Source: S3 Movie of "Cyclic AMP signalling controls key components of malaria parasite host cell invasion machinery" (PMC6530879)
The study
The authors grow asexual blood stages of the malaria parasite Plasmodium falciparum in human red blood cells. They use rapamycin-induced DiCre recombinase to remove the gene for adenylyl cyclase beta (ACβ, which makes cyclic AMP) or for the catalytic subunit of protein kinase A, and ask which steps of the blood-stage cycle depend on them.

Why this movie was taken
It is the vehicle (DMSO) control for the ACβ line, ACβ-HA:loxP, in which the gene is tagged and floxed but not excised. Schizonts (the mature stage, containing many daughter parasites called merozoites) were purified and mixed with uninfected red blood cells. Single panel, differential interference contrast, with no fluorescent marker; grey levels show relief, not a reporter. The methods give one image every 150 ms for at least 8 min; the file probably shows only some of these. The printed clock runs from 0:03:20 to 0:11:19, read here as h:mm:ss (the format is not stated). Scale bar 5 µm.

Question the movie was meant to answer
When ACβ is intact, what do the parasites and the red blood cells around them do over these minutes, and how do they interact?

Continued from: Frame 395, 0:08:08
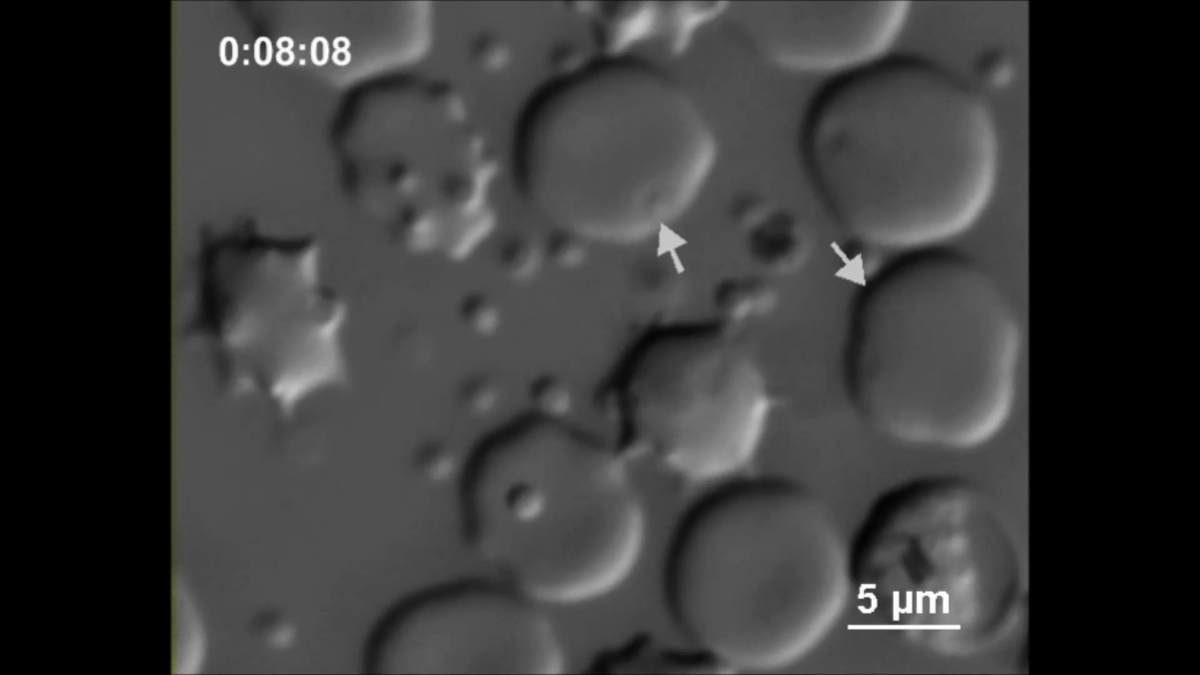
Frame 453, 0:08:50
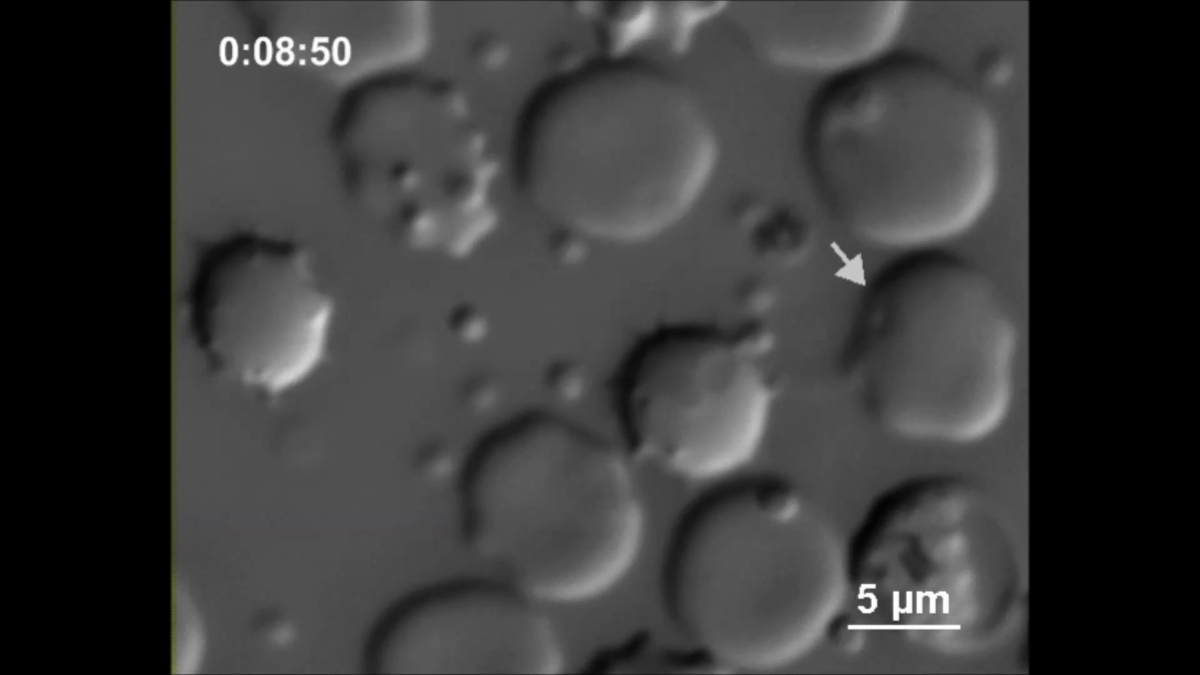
The third host is probably taking in a second merozoite. The merozoite lodges at its rim by about 0:08:09, and the host buckles at once, with distortion spreading to other parts of the margin by 0:08:15. The merozoite rests at the rim until about 0:08:29, then settles inward at 0:08:32–0:08:35 as the margin points outward beside it, and its relief fades to a faint trace by 0:08:50. Grip, rest and sinking fit adhesin- and motor-driven entry, though the margin is still distorted and entry is not resolved. If the earlier entry was real, it has not blocked further attack.

The smaller lower cell's merozoite finally shifts across its host's face after 0:08:21 and is gone by 0:08:50 without leaving a trace, so four minutes of adhesion did not commit it to invade. A merozoite now on the neighbouring cell's rim may be the same one.

The left cell rounds up with short spines, as the first host did, suggesting that echinocytes progress towards spheroechinocytes. On the second host, another merozoite lands by 0:08:43, dents the rim at 0:08:45 and moves along it, which explains the rough patch at 0:08:50. The upper cell's faint ring weakens and flickers after about 0:08:42, probably with focus.

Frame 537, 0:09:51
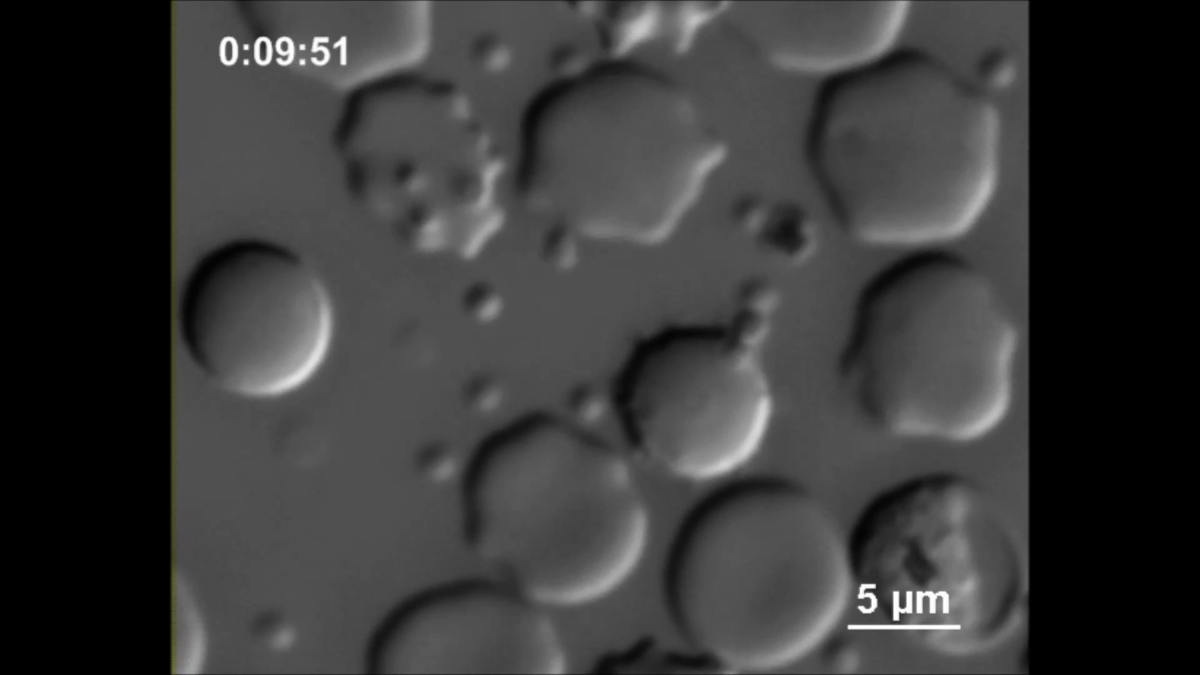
Crenation is now spreading to the later hosts, supporting the idea that a delayed host response follows attack. The upper cell turns angular from about 0:09:30 and forms sharp points by 0:09:51, roughly 100 seconds after its merozoite faded. The second host becomes polygonal about three minutes after probable entry; the merozoite on its surface moved off by about 0:08:57, so that roughness was a passing contact. The third host's margin turns concave on the side away from its merozoites from about 0:08:53, some 75 seconds after its first probable entry, which suggests that it is starting to crenate as a whole. These lags exceed the 31–38 second averages in other work (PMC4344246), so each link from entry to crenation stays tentative.

The left cell loses its spines by about 0:09:20 and ends as a smooth sphere about 6.4 µm across, narrower than the original disc of about 8.8 µm. Swelling, membrane loss, or both could explain this; the first host lags, still carrying short spines and attached merozoites.

The third host's second body fades further, so entry remains probable. The neighbour of the smaller lower cell keeps its smooth outline after a merozoite crosses its face and is gone by 0:09:10, so contact is not always enough. A cell at the field edge turns slightly angular without observed entry, so unseen contact or another stress remains possible.

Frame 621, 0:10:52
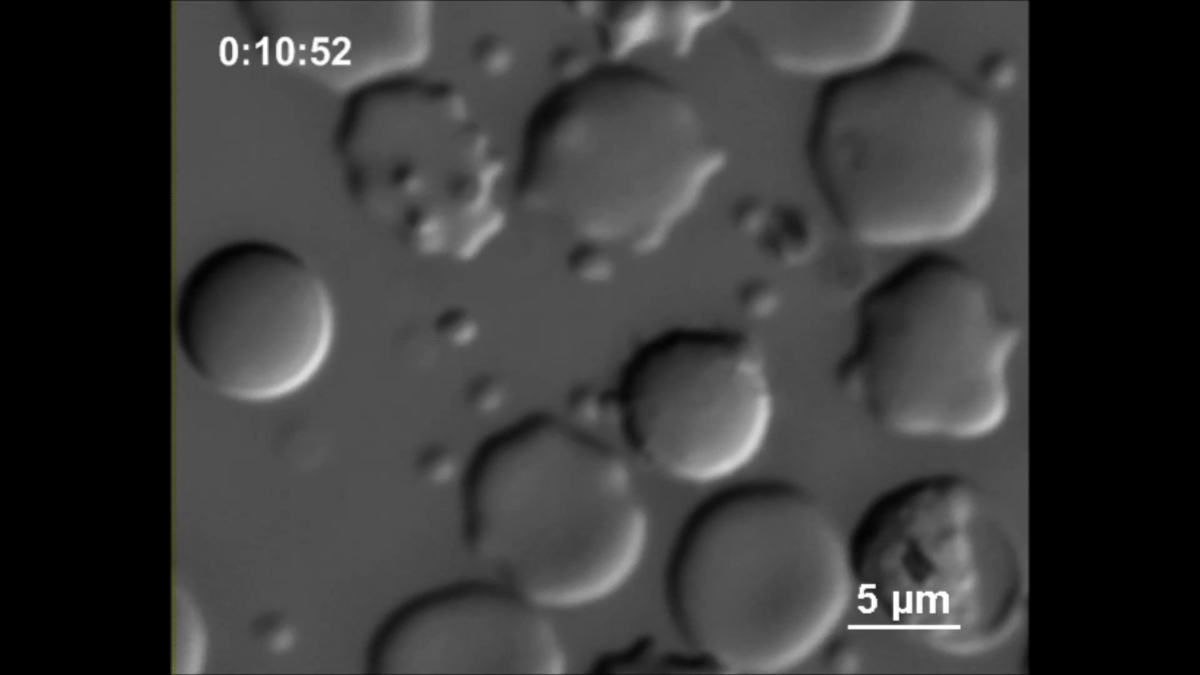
The invaded red cells have moved into fuller crenation, while I see no convincing new entry. The third host changes most: shallow distortions become pointed projections with concave stretches between them by 0:10:42, about three minutes after its first probable entry. This makes echinocytosis the better reading of its lingering distortion than continued gripping, although merozoites touching its rim between 0:10:11 and 0:10:42 could contribute. The upper cell also adds spikes from 0:10:01, while the second host stays polygonal. Its faint internal mark becomes a clearer small ring in the same place by about 0:10:32, supporting a parasite inside, though focus could sharpen it.

The first host loses more of its spines, following the left cell, which stays a smooth sphere. Recovery therefore probably runs on each host's own clock, through restored volume or membrane loss. By contrast, the cell crenated before egress barely changes, suggesting a different, stable injury. Several merozoites remain outside, some drifting, and the pigmented parasite has not egressed.

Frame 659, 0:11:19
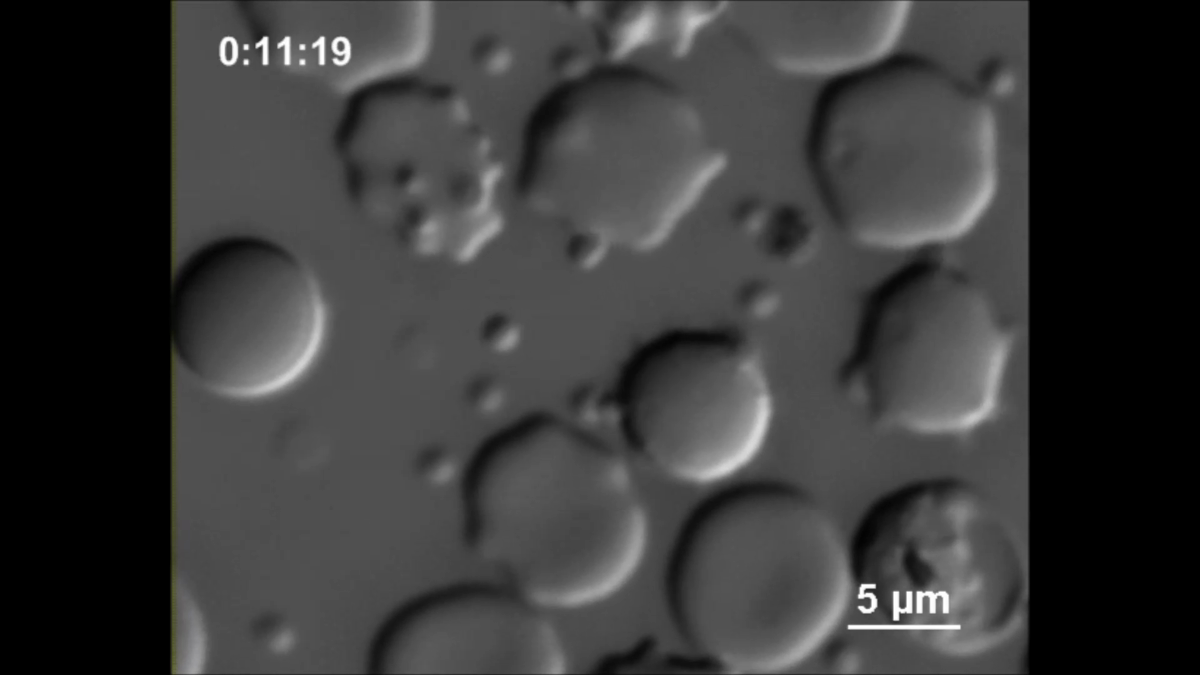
The invaded red cells are still remodelling as the movie ends, and no new entry is convincing. The third host changes most: by about 0:11:06 its broad lobes and deep concavities give way to a more compact body with shorter, finer spikes. It is probably advancing along the echinocyte series, as the first and left cells did before rounding, perhaps through further water or membrane loss. The second host stays polygonal, its internal ring still in place, while the upper cell's lower spike blunts into an angle. The left sphere slides slightly without changing shape.

Leftover merozoites still meet hosts nearly eight minutes after egress: one lies against the upper cell's rim, and another appears between the second and third hosts at about 0:11:15. Neither visibly enters, perhaps because invasive competence is waning.

With ACβ intact, then, this parasite completes egress, host deformation and probably several invasions, often followed by crenation. Cyclic AMP's role requires comparison with the knockout.

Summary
A *Plasmodium falciparum* schizont releases merozoites that must grip, deform and enter new red cells before losing competence. Here merozoites stay in a rosette until 0:03:28 and are scattered by 0:03:34, leaving haemozoin behind. They deform nearby hosts at once, with a deep groove at 0:03:47, and fold the left cell repeatedly until about 0:04:27. Entry near 0:04:07 is unproven, because a merozoite is seen outside the same rim at 0:04:13–0:04:15. The central host has a clearer sequence: buckling at 0:05:24, then a merozoite fading inside the rim by 0:06:13. Similar fading suggests entry into the far cell (about 0:06:34), the third host (0:07:37, perhaps again by 0:08:50) and the upper cell (0:08:08). In the third host, grip, rest and sinking follow in order.

Probable hosts then crenate on separate clocks: the central cell by 0:06:34, the upper cell by 0:09:51, the third host from about 0:08:53 with points by 0:10:42, while the far cell becomes only polygonal. The central and left cells later round up. Known adhesins, the actomyosin motor and rhoptry discharge could drive these steps, but none is visible here.

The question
The movie answers this partly. Egress is clear between 0:03:28 and 0:03:34, as are contact and host deformation (0:03:47, 0:05:24) and crenation followed by rounding (0:06:52, 0:08:50, 0:11:19). So a parasite with intact ACβ can rupture its host, and its merozoites engage several neighbours. Entry is probable, not proven: it rests on merozoites losing relief in place (0:05:41–0:06:13, 0:06:19–0:06:34) and, most strongly, on the far cell's internal ring, which persists to the end. Crenation is weak support, because in other work merozoites blocked from entering still cause it (PMC4344246). In the study's companion movie without ACβ, a red cell likewise crenates within a minute while a merozoite stays outside its rim, and another merozoite fades in place on a smooth cell without leaving a ring. Without a marker or depth, focus and tilt remain alternatives. One egress event gives no invasion rate, and cyclic AMP's role needs counts of entry in both lines.

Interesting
1. The left cell crenates (0:07:20–0:07:52) without observed entry, about 25 seconds after a merozoite dents its rim (0:06:52–0:06:57) and leaves. Rhoptry discharge during that contact might suffice, or earlier entry was missed. The crenation is certain, its cause is not. In other work cytochalasin D-treated merozoites crenate red cells without entering (PMC4344246), so a rhoptry reporter with a later check for ring stages in this cell would separate the two.

2. The left and central cells end rounder and narrower than at the start, roughly 8.8 to 6.4 µm across; the left cell widens slightly after 0:08:50. If they are true spheres, a diameter of 6.4 µm encloses about 137 fL within about 130 µm² of membrane, more than a normal red cell's volume of about 90 fL inside a nearly normal area. Swelling may therefore outweigh membrane loss. Confidence is low, since height is not measured. Three-dimensional volume and membrane imaging would test this.

3. A merozoite stays on the smaller lower cell from 0:04:16 to about 0:08:21 without entering, whereas the far cell is probably invaded with little deformation. The merozoite may be spent, wrongly attached or on a resistant host. The long contact is fairly sure. Apical and rhoptry reporters, plus receptor typing, could distinguish these.

